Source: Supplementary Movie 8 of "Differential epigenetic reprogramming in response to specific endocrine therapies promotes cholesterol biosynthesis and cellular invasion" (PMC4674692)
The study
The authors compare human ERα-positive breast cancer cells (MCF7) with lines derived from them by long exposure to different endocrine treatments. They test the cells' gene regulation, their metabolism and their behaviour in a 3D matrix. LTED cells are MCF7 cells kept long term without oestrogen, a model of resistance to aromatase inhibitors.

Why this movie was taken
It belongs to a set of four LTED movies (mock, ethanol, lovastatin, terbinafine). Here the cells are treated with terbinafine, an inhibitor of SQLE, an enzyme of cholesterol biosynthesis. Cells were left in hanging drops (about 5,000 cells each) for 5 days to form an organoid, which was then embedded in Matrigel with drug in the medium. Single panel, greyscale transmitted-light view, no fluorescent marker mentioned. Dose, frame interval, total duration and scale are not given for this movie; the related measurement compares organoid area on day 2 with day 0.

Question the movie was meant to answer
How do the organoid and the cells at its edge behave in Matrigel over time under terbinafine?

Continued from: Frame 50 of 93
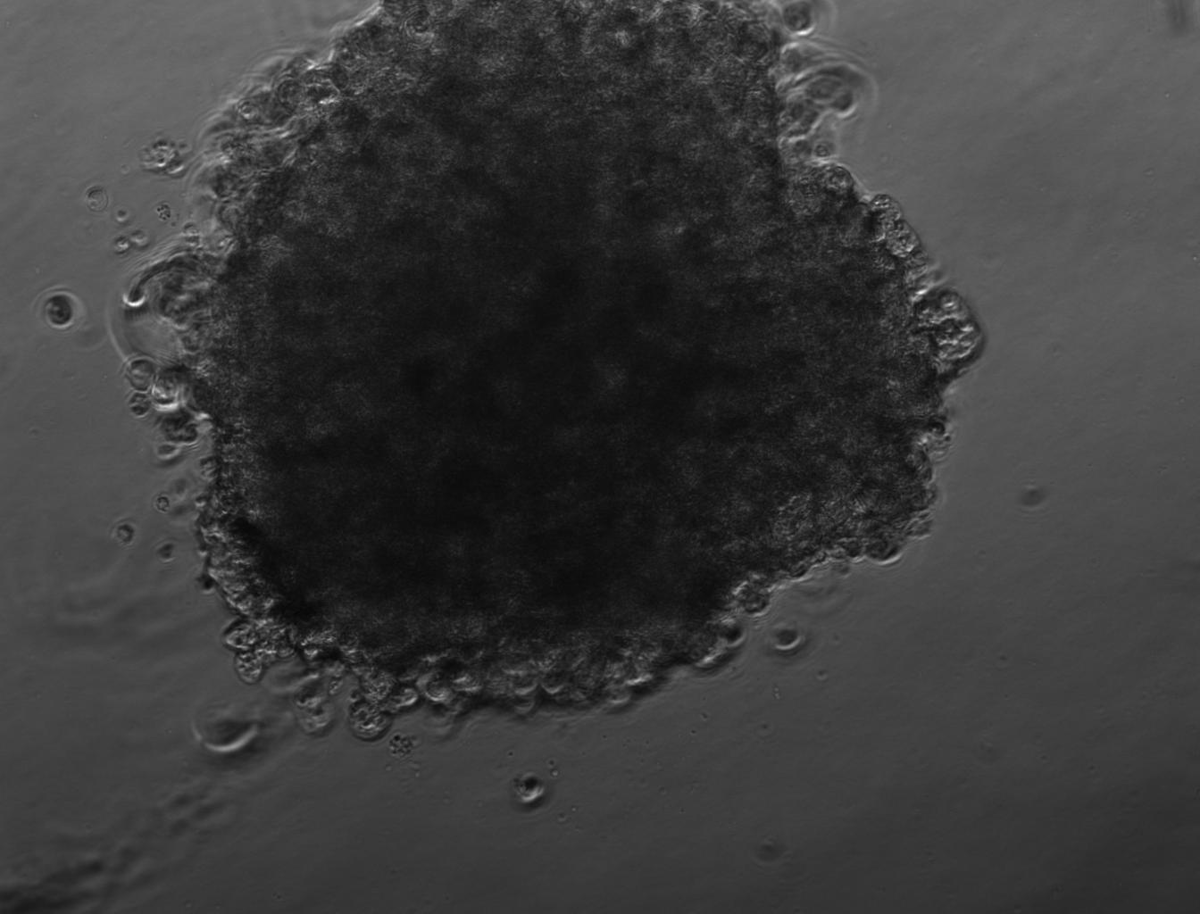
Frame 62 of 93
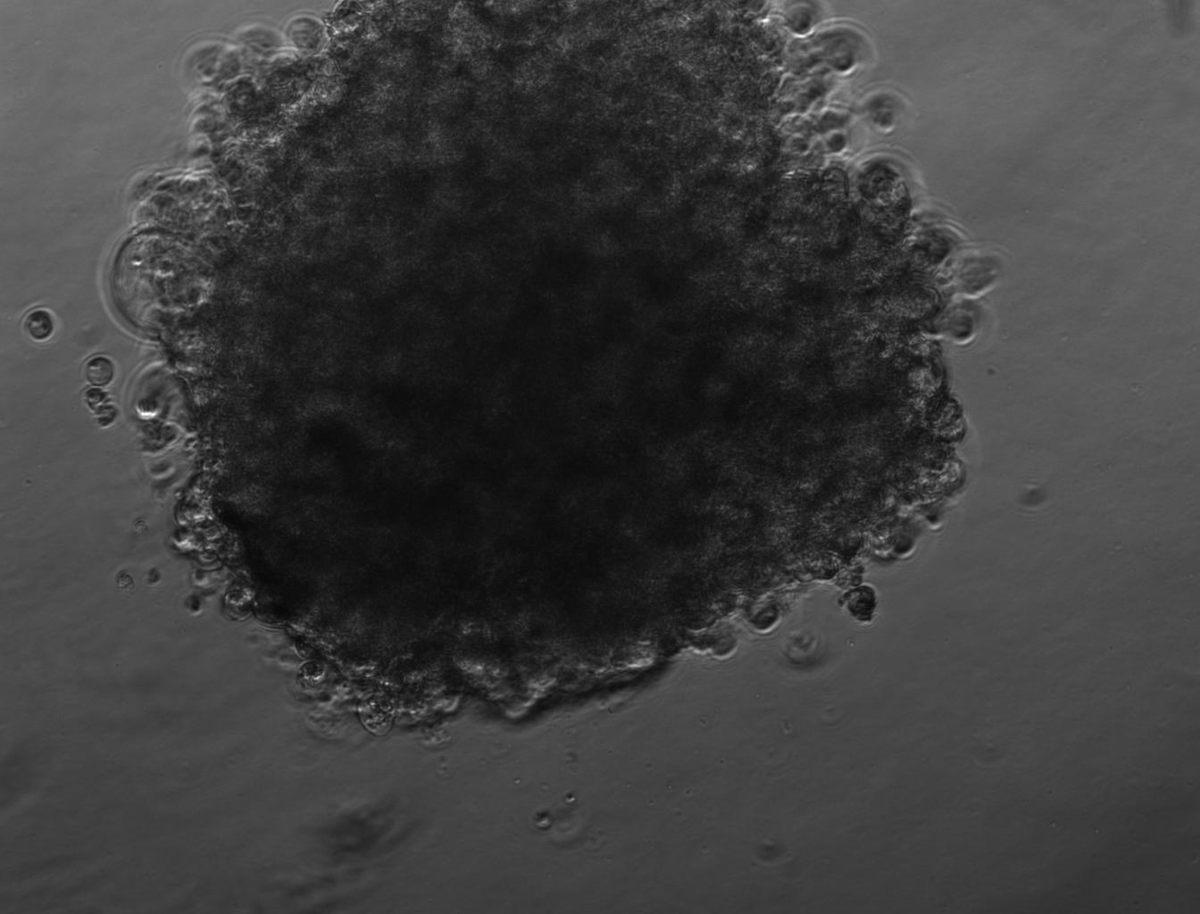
The organoid still spreads as an attached mass, but its edge keeps turning over. The multicellular bud at the corner shrinks early to a fine point, then disappears into the rim as cells below it advance. This supports neighbours catching up under cell-cell adhesion and tension, though some bud cells could have been lost. A wedge-like projection on the lower rim is also brief.

Late in the interval, rounded cells pile up in the notch above the corner and beyond it, while the opposite upper flank becomes a broad lobed front that overtakes loose debris. These blunt clusters suggest weakly flattened cells carried outward together; focus shift may exaggerate their roundness. The lower opposite edge instead retracts locally, and the inward drift of loose cells below the organoid no longer holds, so matrix displacement has changed.

Cells spread over or into the large blister from its base, while three small rounded bodies separate beside it, probably shed. No invasive strand forms under terbinafine.

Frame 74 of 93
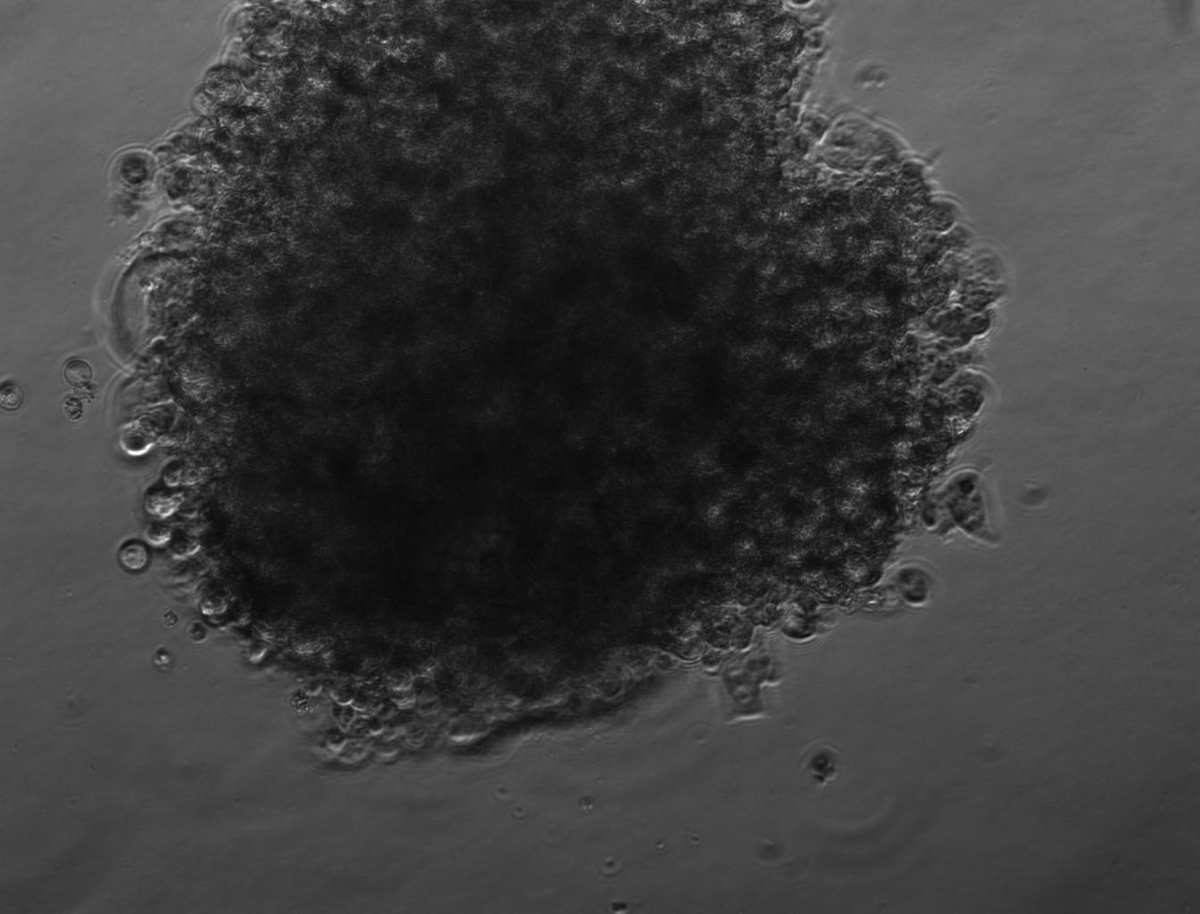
The organoid edge is becoming more exploratory: surface cells now extend sharp, matrix-directed protrusions. On the lower corner side, a pointed projection emerges midway, rounds up, then re-extends as a broad-fronted wedge on a narrow base; nearby, a square-ended column appears late. These suggest integrin-based grip and actin-driven protrusion, probably by small groups, but both remain attached.

Spreading is reversible. Cells piled in the notch first flatten and elongate into the gel, then retract or merge into a smooth-edged cluster, suggesting transient adhesion overcome by tension. The opposite upper lobes also draw in, while the lower rim advances. A loose body beyond that rim is carried outward by several cell diameters, comes into sharper focus and then stops abruptly; a shed cell settling onto a firmer layer, or carried by shifting gel, fits better than migration.

Early on, one rounded rim cell disintegrates into granular fragments, probably dying. Individual cells become easier to resolve within the mass, consistent with thinning as it spreads, though focus may contribute. Protrusion and death coexist under terbinafine; neither can be credited to it here.

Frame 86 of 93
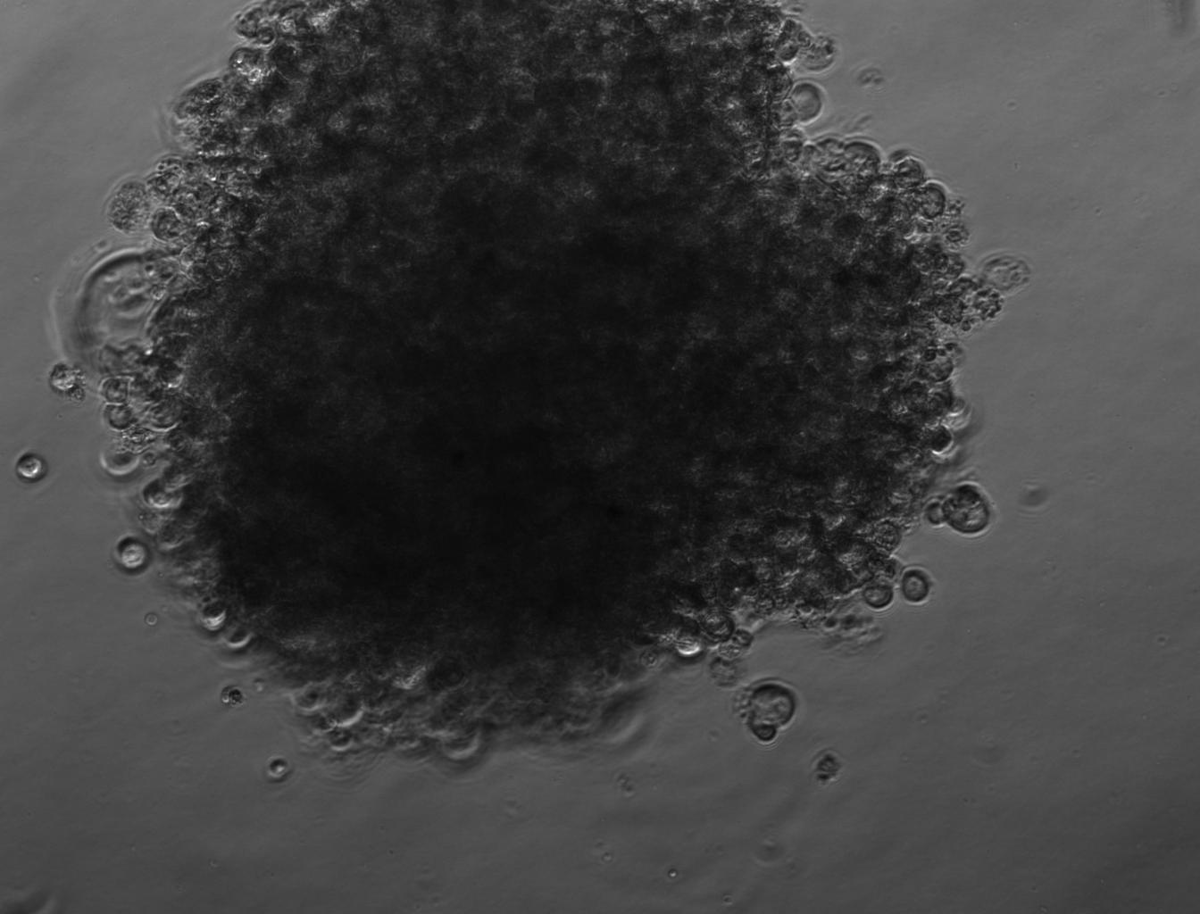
The organoid is now shedding cells from its edge rather than gaining ground: protruding surface cells round up, and a small group separates. The square-ended column loses its flat front early, rounds into a compact cluster and moves outward. There it spreads again, with a square, angular outline around frames 81 to 83, before rounding up by the end, so its cells were alive and could grip matrix after leaving the rim. Only granular remnants now lie between this two- or three-bodied group and the rim, the first convincing detachment of cells that had been protruding. The bridging cell turns granular in the last step, so its break-up, perhaps by death, may have completed the release.

The nearby wedge rounds up and stays off the rim for most of the interval, linked only by small bodies, then slips back toward it in the last step, suggesting lost matrix grip and restored cortical tension.

Elsewhere, a rounded cell above the large blister becomes granular and others on the opposite rim fragment, probably dying. The blister swells again, supporting a fluid-filled body, and its flank moves outward, yet total visible area hardly changes. The smooth cluster in the notch resolves late into separate round cells, fitting weakened cohesion. Whether terbinafine favours this shedding needs the controls.

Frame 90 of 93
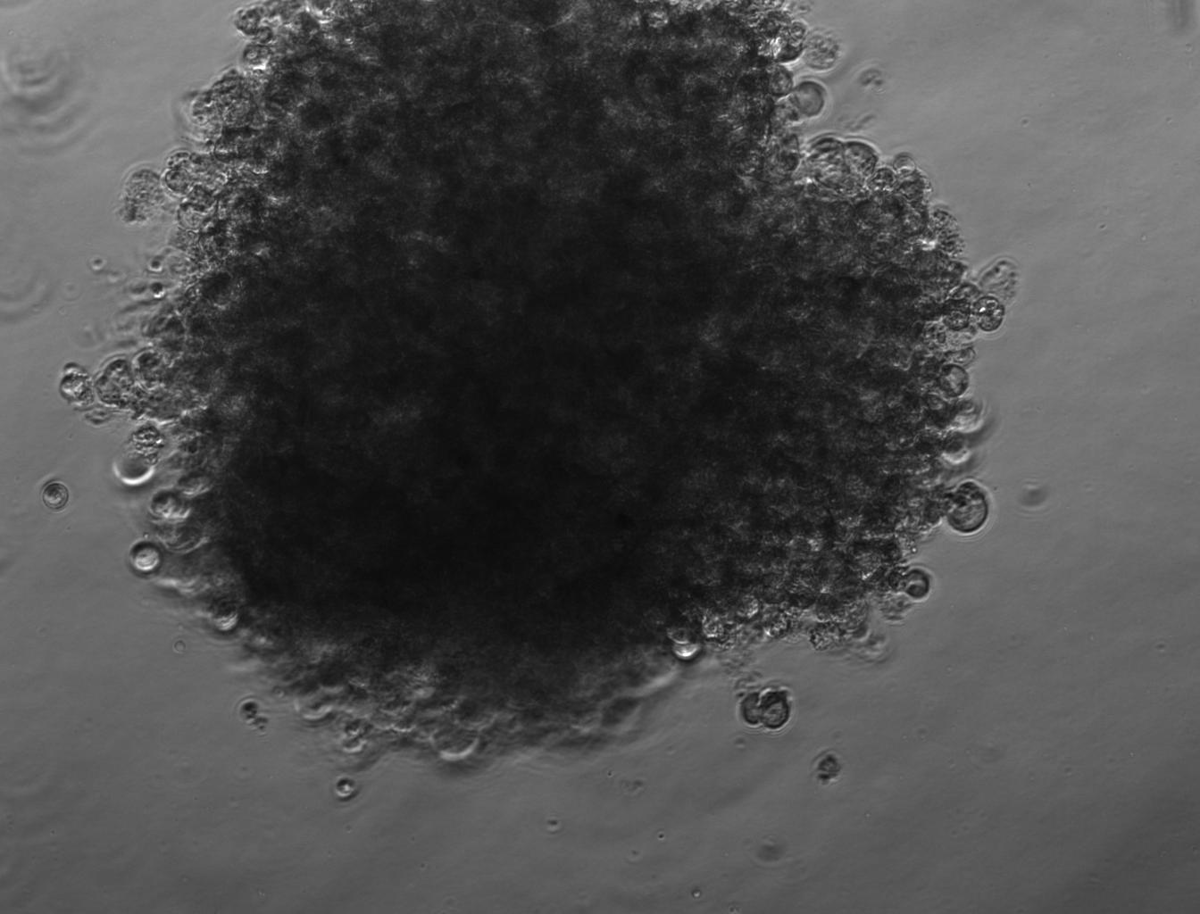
The large blister finally ruptures. It stays distended for the first half, then its thin wall disappears within one step, leaving small bodies and faint strands beside the rim. That abrupt loss strengthens the case for a pressurised, fluid-filled sac, probably a cyst or dying-cell bleb; membrane failure is likely, though whether terbinafine-altered sterols weakened it is untested.

Cells at its base were already gathering outward before the rupture. Afterwards they form a short, blunt chain reaching the rounded body that had lain outside, so the space is probably being occupied by loosely adherent cells, not a polarised invasive strand. Nearby, the granular cell becomes ragged, supporting death.

On the other side, the former wedge cell makes one last brief, two-pointed extension, then rounds up within a step and is drawn against the rim, so protrusion is still being tried but not held.

Loose cells below the blister flank drift steadily toward or along the organoid, before and after rupture alike, which points to slow matrix strain or flow rather than recoil from the collapse. The detached group rearranges into two similar bodies but barely travels, so its release has not led to migration. Net spreading has stalled.

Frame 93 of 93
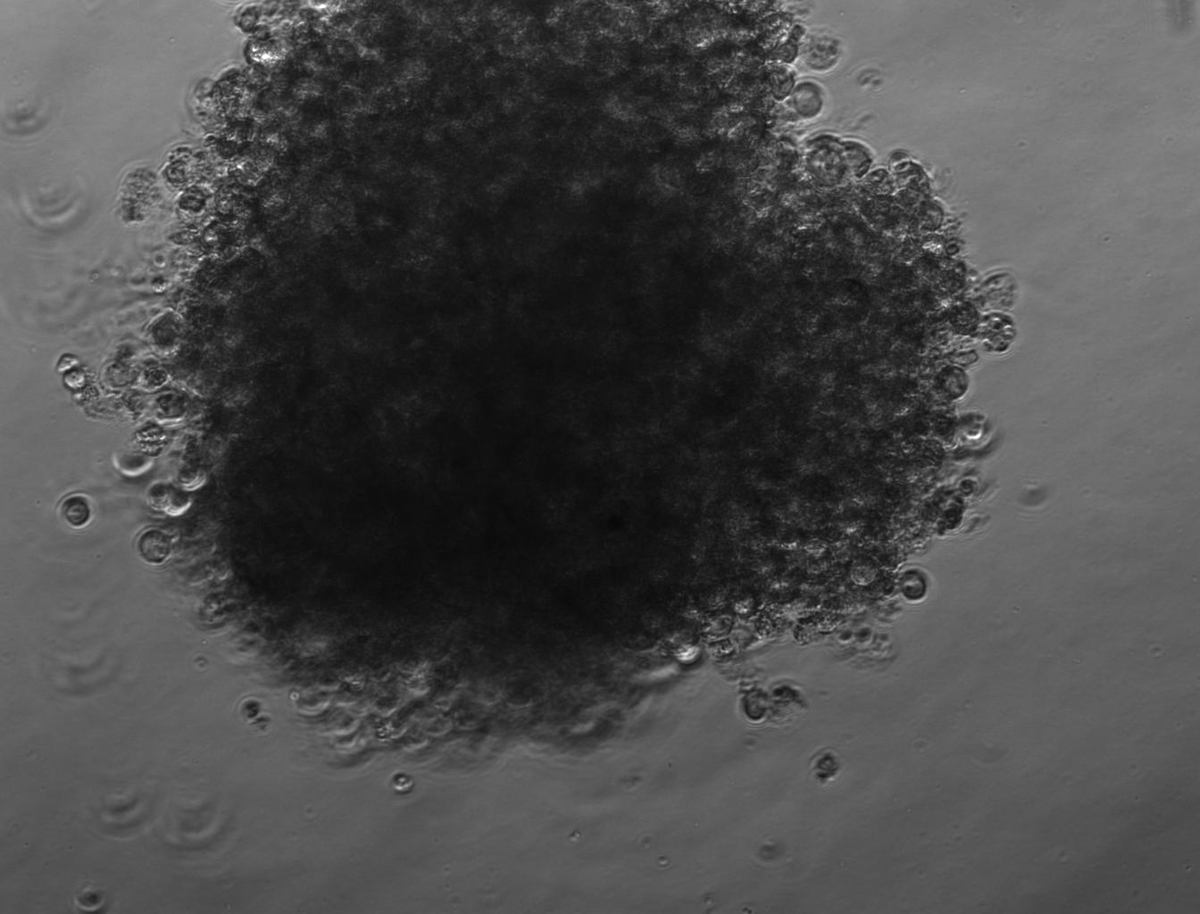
Edge cells keep dying while the organoid's spreading stands still. The swollen, rounded cell that had formed the wedge collapses within the first step, leaving dark, shrunken remnants and wisps of debris, so failed protrusion here ended in death. One step later, a body in the detached pair loses its smooth outline and becomes ragged. Abrupt loss of swollen, round cells suggests membrane rupture, either primary lysis or secondary necrosis after apoptosis; without a death marker these cannot be separated. Another rim cell turns coarsely granular and bulges outward, probably also failing.

The outermost body of the blunt chain breaks into small refractile pieces, and its neighbours look granular. The chain and the detached pair therefore contained failing cells by this stage, even though they had reached outward before.

Loose cells below the blister flank keep drifting toward or along the organoid, but the outline barely changes. The organoid ends cohesive, with a crumbling edge and no invasive strands; whether terbinafine increased death or limited spreading requires the mock and ethanol movies.

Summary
LTED cells form a cohesive organoid whose edge reflects a balance between tension across cell-cell junctions, grip on the matrix and cell loss. From frames 1 to 12 the organoid compacted, losing nearly 30% of its projected area and gaining a smooth rim, probably through actomyosin contraction; in other breast spheroids, cortical contractility and tissue surface tension keep clusters compact (PMC11078555). By frame 18 compaction had nearly stopped. By frame 30 surface cells were advancing in attached groups, and by frame 40 blunt, cobbled lobes surrounded most of the mass. Through frame 62 these lobes formed, merged and retracted as spreading continued. Sharper protrusions appeared by frame 74, but most rounded up or withdrew. A small group left the rim, respread briefly in the gel and rounded up by frame 86; the large blister ruptured between frames 88 and 89; and the cell that had formed a wedge collapsed at frame 91. Visible area was flat from frame 74 on. Final width was about a quarter above the compacted minimum but close to the starting width. During compaction, loose material near the rim moved inward more than material farther out, which suggests mechanical coupling through the gel; later the gel also slid and drifted.

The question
The movie answers the descriptive question partly. Under terbinafine, the organoid first contracts (frames 1 to 12), then spreads collectively (from about frame 24 to 74), then stalls. It ends cohesive, with rounded, shed and probably dying edge cells. No sustained invasive strand forms, so terbinafine at this dose does not abolish spreading. The three companion movies add a limited comparison, one organoid each. Mock, ethanol and lovastatin organoids also compact first, so compaction is not a drug effect. Their lobes appear later, around frames 40 to 50 if intervals match, but visible area still grows over roughly the last 20 frames: about 17% in mock, 16% in ethanol and 9% in lovastatin, against none here. From minimum to end it rises about 2.0-fold, 1.8-fold, 1.6-fold and 1.5-fold respectively. Mock and ethanol edges also end with sharp, tapered protrusions, while the terbinafine and lovastatin edges stay mostly rounded. This fits reduced late spreading under terbinafine, but all four organoids leave the field, so these are visible areas only, and no time scale is given for matching frames to day 2.

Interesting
First, compaction precedes spreading in all four movies, so an area ratio of day 2 to day 0 could hide substantial outgrowth or mix contractility with migration. The terbinafine organoid starts spreading first and stops first. The sequence is clear; the mechanism is inferred. Measure area from each organoid's minimum, inhibit myosin II, and track beads in the gel.

Second, thin-walled blisters swell, flatten or abruptly collapse, several in turn before the largest bursts near the end. Large blisters also occur on mock and ethanol organoids, so they are not specific to terbinafine. They could be fluid-filled cysts or blebs of dying cells; fluid filling is likely. Use confocal imaging with membrane and viability dyes, change osmolarity, and compare how long blisters last in each treatment.

Third, edge cells protrude, round up, then detach or fragment (frames 74 to 93); the wedge cell can be followed through the whole sequence to collapse. Lost matrix grip may trigger death, or failing cells may lose grip first. Few cells show it, so confidence is moderate to low. In neuroendocrine cancer cells, SQLE inhibition kills through squalene build-up rather than sterol loss (PMC6327044); whether that applies to LTED cells is unknown. Combine caspase and membrane-integrity reporters with integrin imaging, and test SQLE knockdown with cholesterol rescue, or with a block upstream of squalene, to separate the two.

